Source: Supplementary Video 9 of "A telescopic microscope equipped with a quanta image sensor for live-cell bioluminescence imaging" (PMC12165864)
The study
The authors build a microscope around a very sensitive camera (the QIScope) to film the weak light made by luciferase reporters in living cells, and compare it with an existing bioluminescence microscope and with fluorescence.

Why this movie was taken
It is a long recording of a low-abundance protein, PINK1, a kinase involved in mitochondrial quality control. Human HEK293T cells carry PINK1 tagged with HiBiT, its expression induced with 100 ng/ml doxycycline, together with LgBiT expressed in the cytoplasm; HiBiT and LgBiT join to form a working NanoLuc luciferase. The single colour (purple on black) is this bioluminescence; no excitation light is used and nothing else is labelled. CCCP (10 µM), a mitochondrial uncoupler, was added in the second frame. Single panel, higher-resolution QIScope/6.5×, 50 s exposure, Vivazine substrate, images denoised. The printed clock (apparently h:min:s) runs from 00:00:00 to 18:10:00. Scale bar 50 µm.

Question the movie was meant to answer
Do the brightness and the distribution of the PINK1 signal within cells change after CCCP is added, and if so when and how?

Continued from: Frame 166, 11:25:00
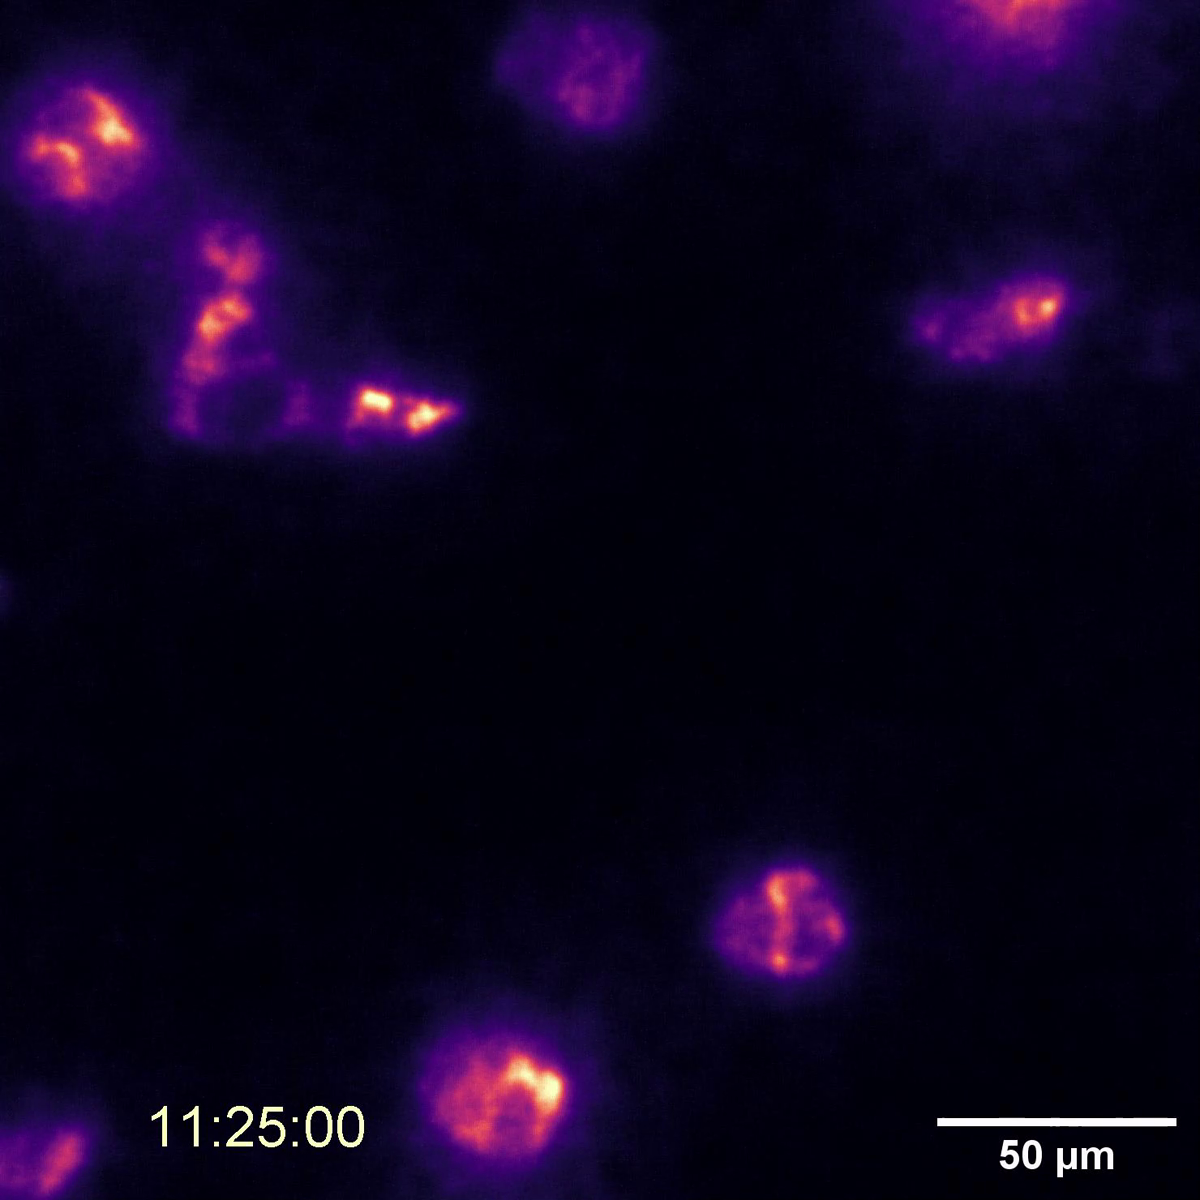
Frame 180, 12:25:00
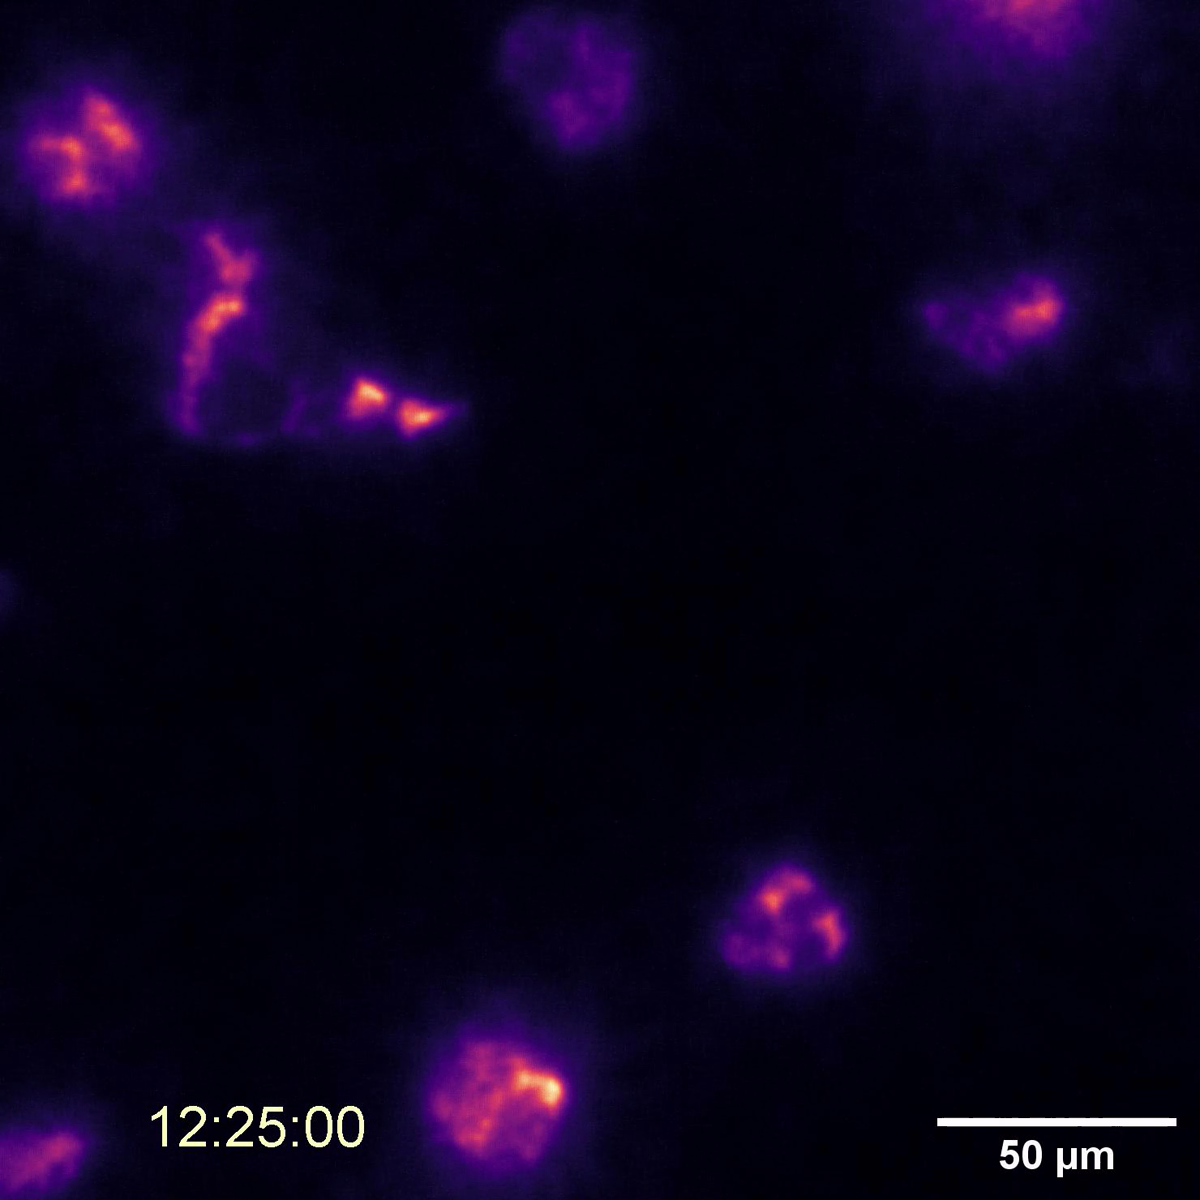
The cells keep losing PINK1 signal, and the densest bodies are no longer spared. The spread cell's two tip bodies dim gradually, shrink and stand farther apart, so the persistence I noted at 11:25 was only slower loss. The touching pair and the out-of-focus mass at the field edge fade too, which keeps substrate depletion or falling synthesis as likely shared causes, though PINK1 turnover could still contribute.

The remaining PINK1 stays on structures outside the nucleus that change form. The rounded cell's lumpy mass draws out into a slender strand beside the spread cell's dark nuclear area, probably depolarised mitochondria squeezed into thin cytoplasm; where the cells adjoin, either could own its lower end. The lower elongated cell's central strand breaks up by about 11:55, leaving separate patches around dark areas. One patch at its edge brightens by 12:25 despite the overall decline, suggesting regrouping or reorientation more than simple loss. Its neighbour's bright mass narrows to a short bar while mottled cytoplasmic signal remains. Mitophagy is still not shown.

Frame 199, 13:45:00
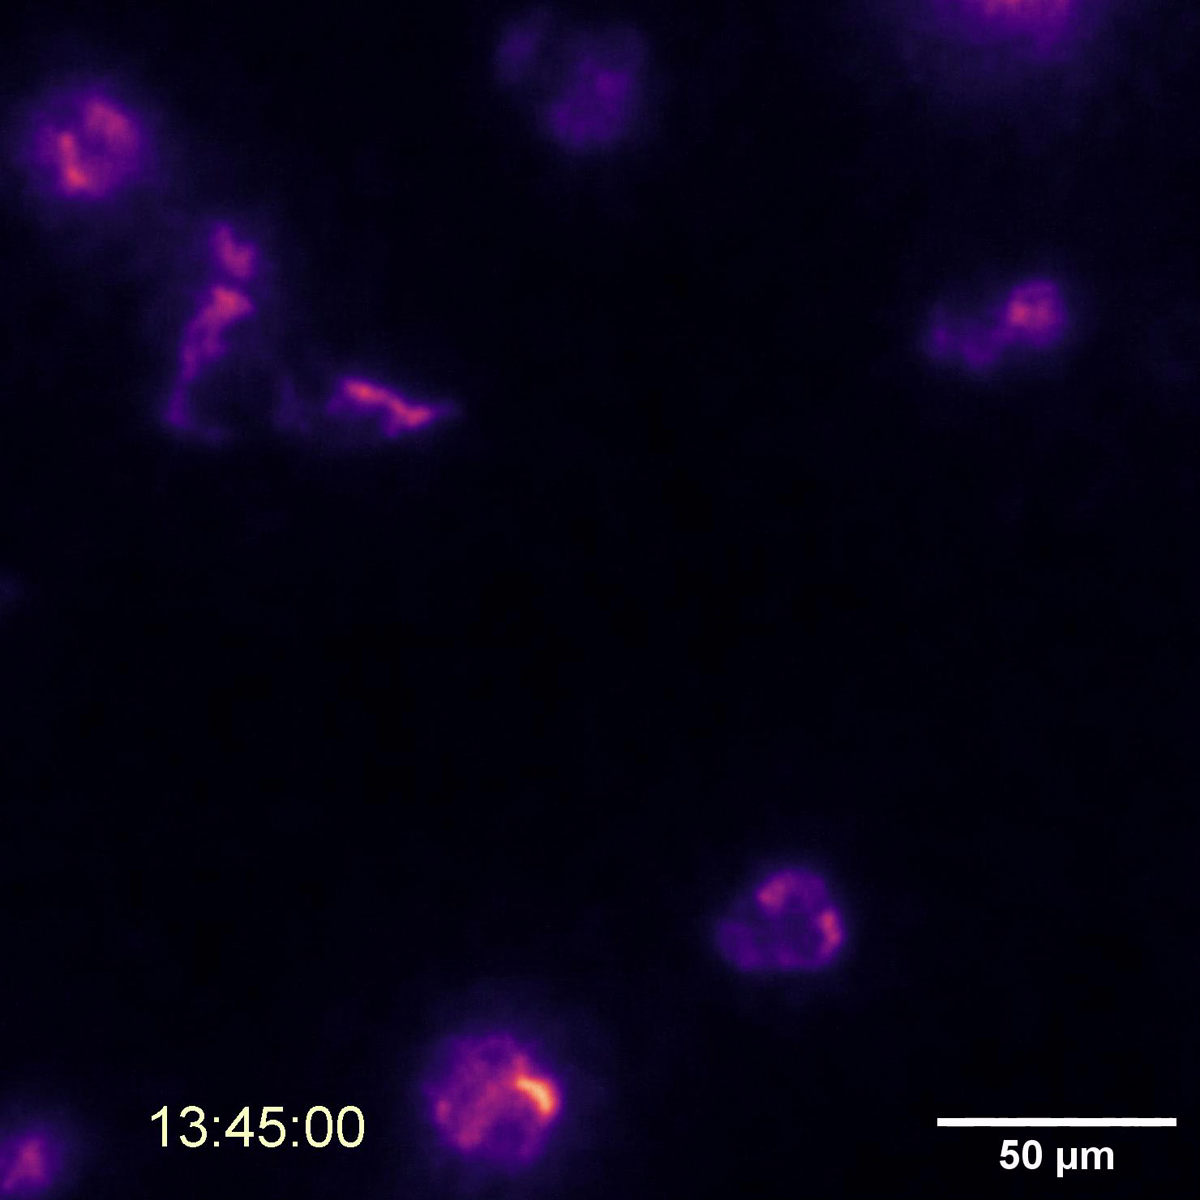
The cells keep losing PINK1 signal, gradually and in nearly every cell, so a shared decline in substrate or synthesis still explains much of it, with turnover possible. The exception is the lower elongated cell's neighbour: its bar stays bright and bends into a crescent beside a newly distinct dark compartment, while its mottled cytoplasm dims. PINK1 may be lost more slowly from this dense structure, or more mitochondria may be gathering there.

The remaining PINK1-bearing structures still change form. The spread cell's tip bodies lengthen and approach by about 13:00, then form a continuous but dimmer strand by 13:45, so the separation I noted at 12:25 was temporary. This probably reflects aggregated mitochondria realigning along the narrow tip; mitochondrial fusion is not shown. The rounded cell's strand splits into upper and lower pieces. The lower elongated cell's edge patch fades, so its earlier brightening did not last. The top cell divides into a faint side lobe and a main mass from about 13:00, perhaps through blebbing or reshaping.

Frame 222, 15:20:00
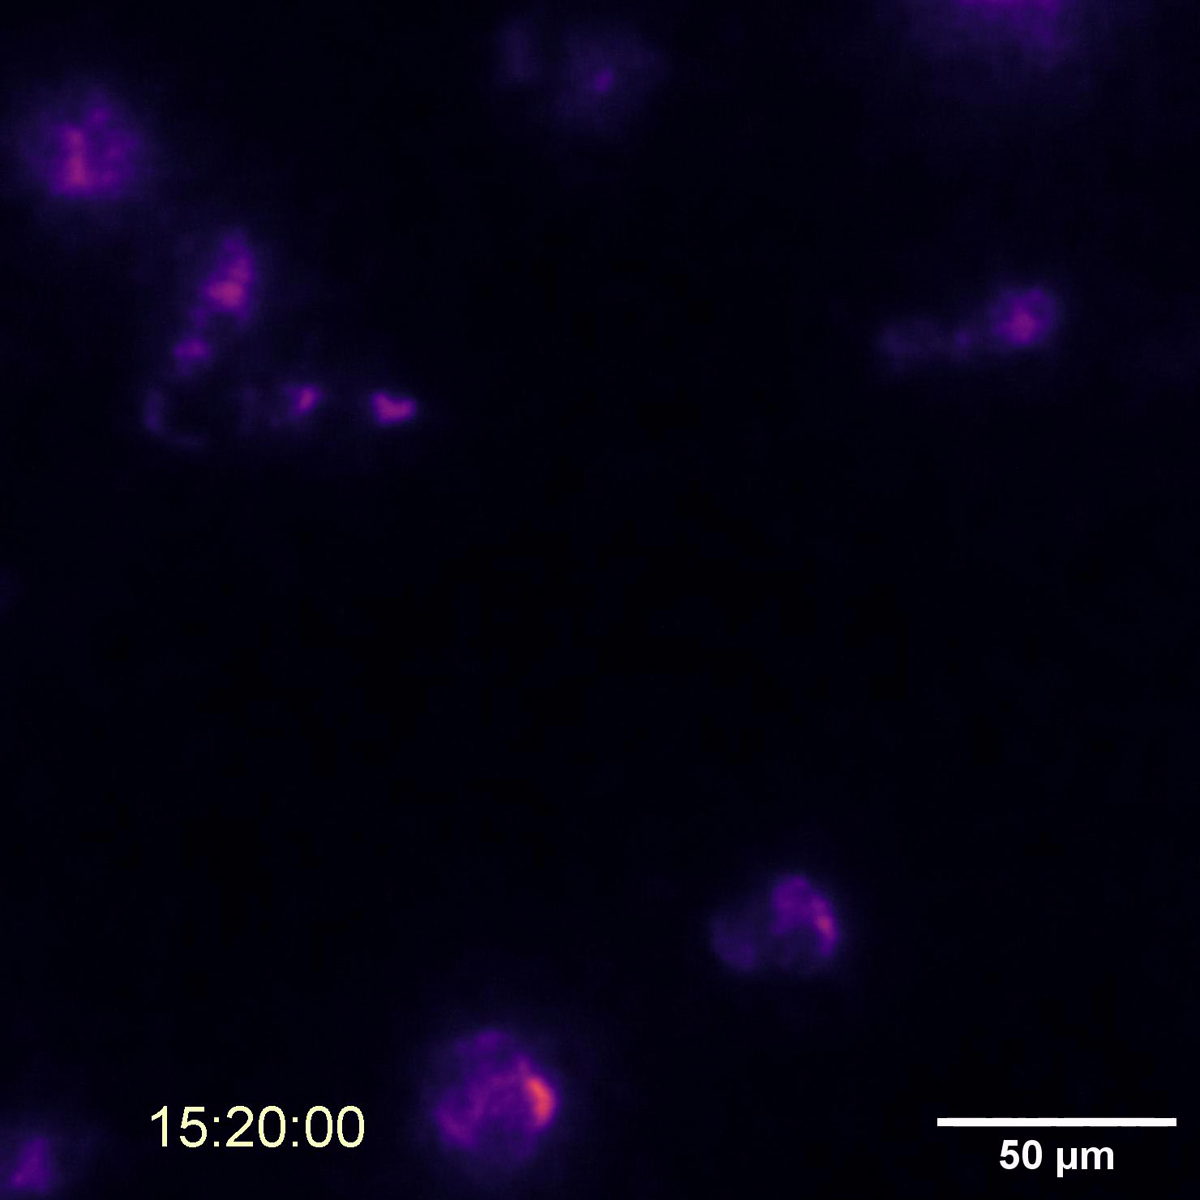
The cells keep losing PINK1 signal, and the densest structures now follow. The crescent in the lower elongated cell's neighbour remains the brightest body but dims by about a third, as fast as its surroundings, so the exception I noted at 13:45 was only a delay. Loss in every cell still fits declining substrate or synthesis, with turnover possible.

The bodies that carry the remaining PINK1 keep separating and joining. The spread cell's tip strand breaks between about 14:15 and 14:35. Its inner piece then shifts toward the nucleus and fades, while the outer one stays compact at the tip, so the strand was probably touching aggregates of depolarised mitochondria rather than a fused structure. The rounded cell's upper pieces rejoin by about 14:00, while its lower strand thins to an isolated spot; a faint arc still outlines the adjoining dark nuclear area.

The touching pair's dimmer part draws out into a thin, faint extension by about 14:45, showing that it still changes shape. Lysosomal delivery remains untested.

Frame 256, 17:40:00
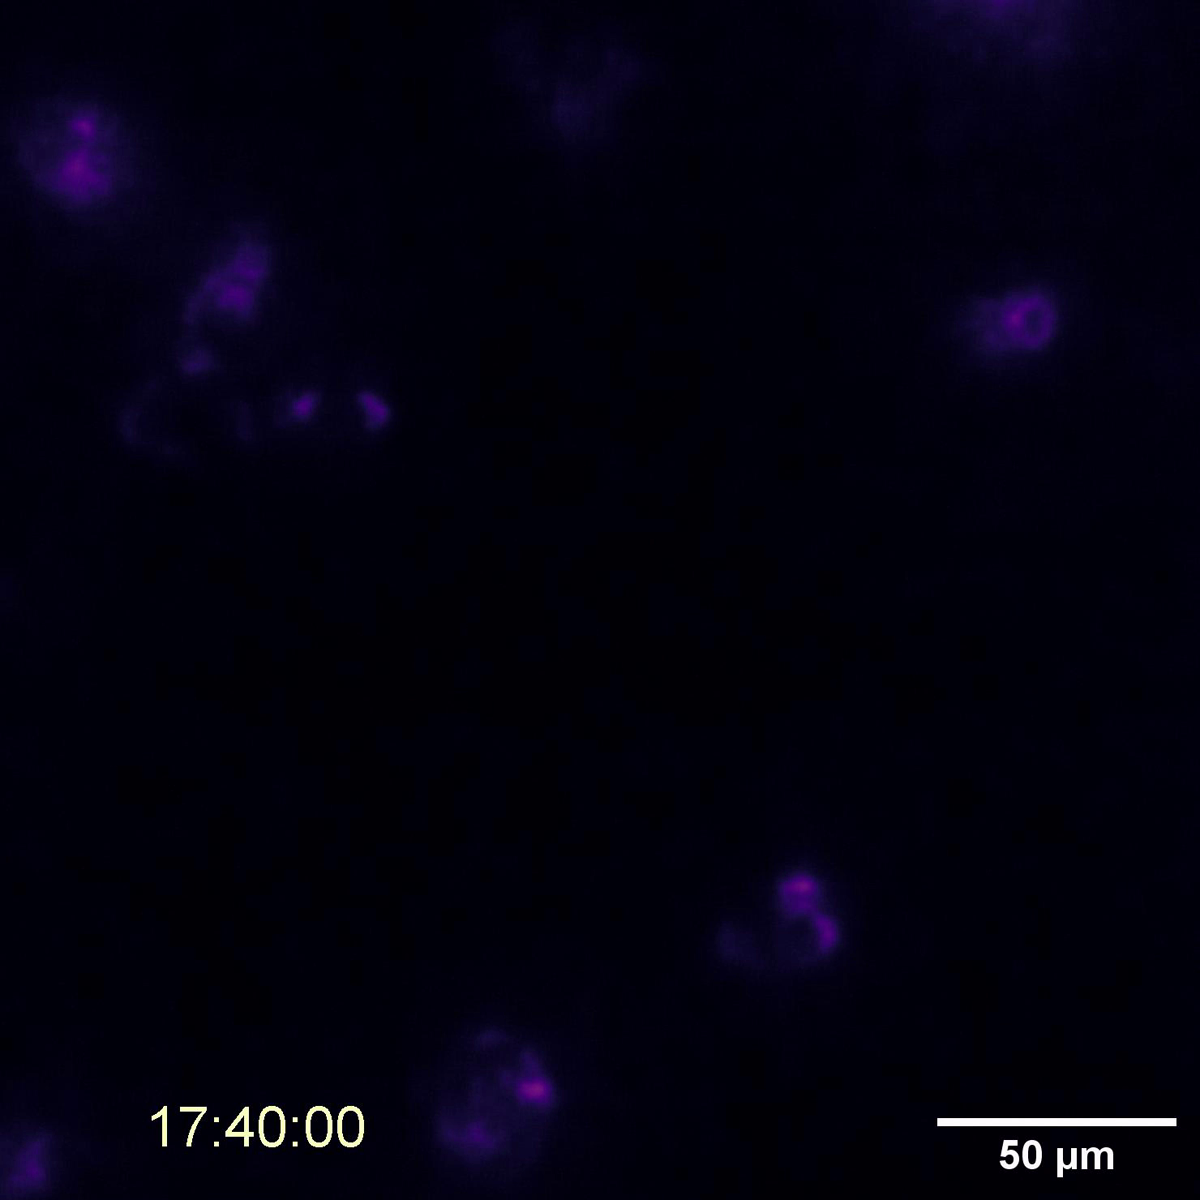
The cells keep losing PINK1 signal, and nearly all now glow weakly. Decline this widespread still suits failing substrate or synthesis, although PINK1 turnover could add to it. The lower elongated cell's neighbour now loses about half its light, and its crescent shrinks to a compact spot by about 16:55 as its surrounding cytoplasm dims. In the rounded cell and its upper neighbour, dense bodies and surrounding signal fade in proportion, so dense PINK1 is not generally spared. The spread cell's inner tip body persists beside the outer one, so the fading I noted at 15:20 did not continue at that pace.

PINK1-bearing structures are still moving. In the lower elongated cell, signal gathers into a bar along one edge by 15:45, holds for about 90 minutes, then separates into two bodies by 17:40, probably as clustered depolarised mitochondria shift around a dark compartment. The touching pair's extension retracts by about 16:55, and a small ring around a dark centre, only hinted at since about 15:00, becomes clear by 17:15. At roughly 8 µm across with a centre of about 3 µm it is small for a nucleus, so it could be mitochondria around a vacuole; engulfment or lysosomal delivery is not shown.

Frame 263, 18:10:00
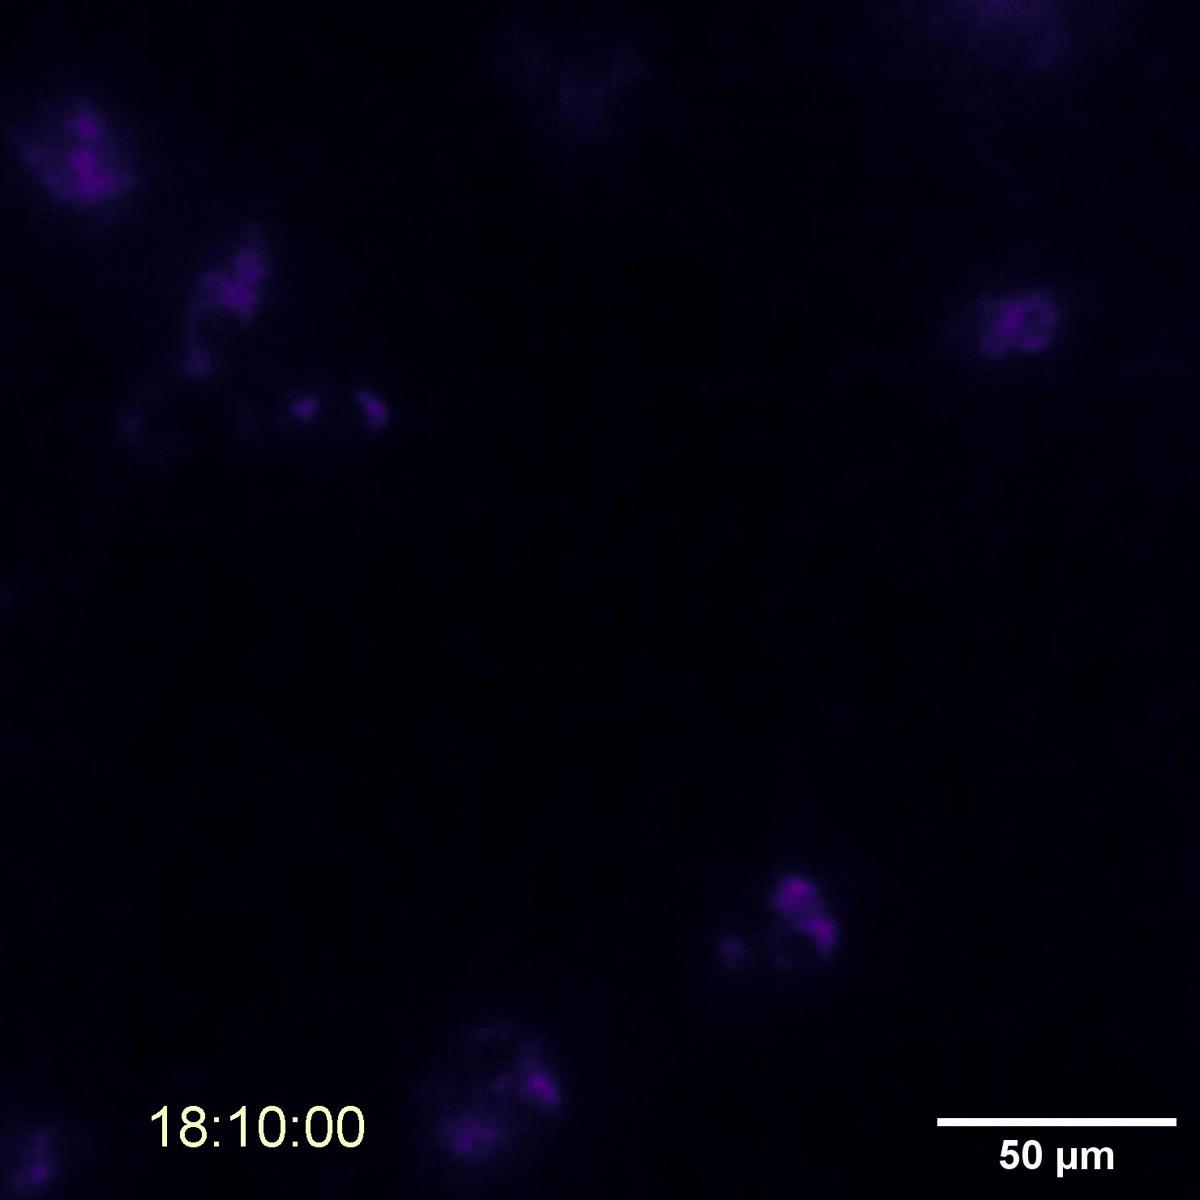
The cells end the recording still losing PINK1 signal slowly. The spread cell's inner tip body shrinks and the arc around its nuclear area nearly vanishes, while the neighbour of the lower elongated cell dims and its compact spot stretches into a streak. The lower elongated cell's two bodies rejoin into a bar by about 17:55, so their separation at 17:40 was brief and probably reflected clustered mitochondria shifting. The touching pair keeps its small ring but gains uneven patches beside it.

Over 18 hours, PINK1 signal dips just after CCCP, rises and concentrates in non-nuclear bodies, peaks near seven and a half hours in most cells, then declines; between 10 and 17 hours most cells halve their light about every three hours. The rise and clustering fit stabilisation on depolarised mitochondria. Such similar timing favours a shared cause of decline, such as substrate depletion or falling synthesis, but PINK1 turnover, recovering membrane potential and cell loss remain possible. Without mitochondrial or lysosomal markers, or an untreated control here, neither mitochondrial location nor mitophagy is proven.

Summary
PINK1 normally stays scarce because polarised mitochondria import and cleave it and the proteasome destroys the fragment. From other work, CCCP collapses the membrane potential, so full-length PINK1 accumulates on the outer membrane [PMC6694515]. HiBiT-PINK1 that meets cytoplasmic LgBiT emits light.

Before CCCP (00:00) the cells hold a low, mostly diffuse cytoplasmic pool. Signal falls to about a third by 00:10, bottoms out around 00:15 and creeps up evenly by 00:25. It then climbs at unequal rates, regaining its starting level between about 01:10 and 03:45 in different cells, and passing it strongly by 05:25, as expected if newly made PINK1 escapes cleavage. Meanwhile PINK1 concentrates into crescents, strands and compact bodies outside dark nuclear areas, probably clustered depolarised mitochondria, which keep joining, parting and changing shape. Light peaks near 07:30 in most cells. The lower elongated cell's neighbour and the spread cell's tip hold level until about 10:00 before fading too. Faint remnants are left at 18:10, through substrate depletion, lower synthesis, PINK1 turnover, recovering membrane potential, cell loss or a mixture.

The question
Both brightness and distribution change, so the movie answers the descriptive question clearly but the mechanism only partly. Brightness dips by 00:10, rises clearly by 01:45, peaks near 07:30 and declines to 18:10, halving about every three hours in most cells between 10 and 17 hours. Distribution shifts from diffuse cytoplasm (00:00) to one-sided crescents and clumps (01:45), then bright bodies separate from the nuclear area (05:25, 11:25), some persisting at 18:10. This fits PINK1 stabilisation on depolarised mitochondria. However, saturation hides the peak height in the brightest cells, though not its timing in dimmer ones; only one pre-drug time point exists; and there is no untreated control, mitochondrial marker or lysosomal marker. Continuing doxycycline induction could contribute to the rise.

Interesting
1. Starting brightness does not predict the response. The top cell begins among the brightest yet peaks at only about one and a half times its starting level, while most others reach four to seven times and the barely visible spread cell's tip about eight or more. Cells may differ in PINK1 synthesis, depolarisation or LgBiT supply. The difference is clear; its cause is unknown. Single-cell potential dyes and a second reporter for PINK1 transcription and LgBiT would test this.

2. The cells dim together to about a third within ten minutes of the start, before PINK1 rises. Cytosolic acidification, disturbed substrate or focus, or real PINK1 loss could explain it. I am confident of the dip, not of its cause. Vehicle addition, constitutive NanoLuc and a pH sensor would separate these.

3. Cells that rise at very different rates peak together near 07:30, and most then fade with similar half-lives. In neuroblastoma cells PINK1 was higher after 24 h of CCCP than after 3 h [PMC3898697], and PINK1 loss in partly depolarised HeLa cells was out of step between cells [PMC6694515]. A shared limit, perhaps Vivazine running down, is therefore my leading guess; the timing is clear, the cause is not. Re-adding substrate, constitutive NanoLuc and parallel PINK1 blots would test it.

4. PINK1-rich bodies join and part reversibly, as in the spread cell's tip, whose bodies form a strand by 13:45 and then break apart. They may be touching mitochondrial aggregates. Dense bodies outlast the surrounding signal only in the two lower cells; elsewhere both fade roughly in proportion, so general protection of clustered PINK1 is not supported. Mitochondrial and lysosomal markers, cycloheximide chase and Parkin manipulation would test this.

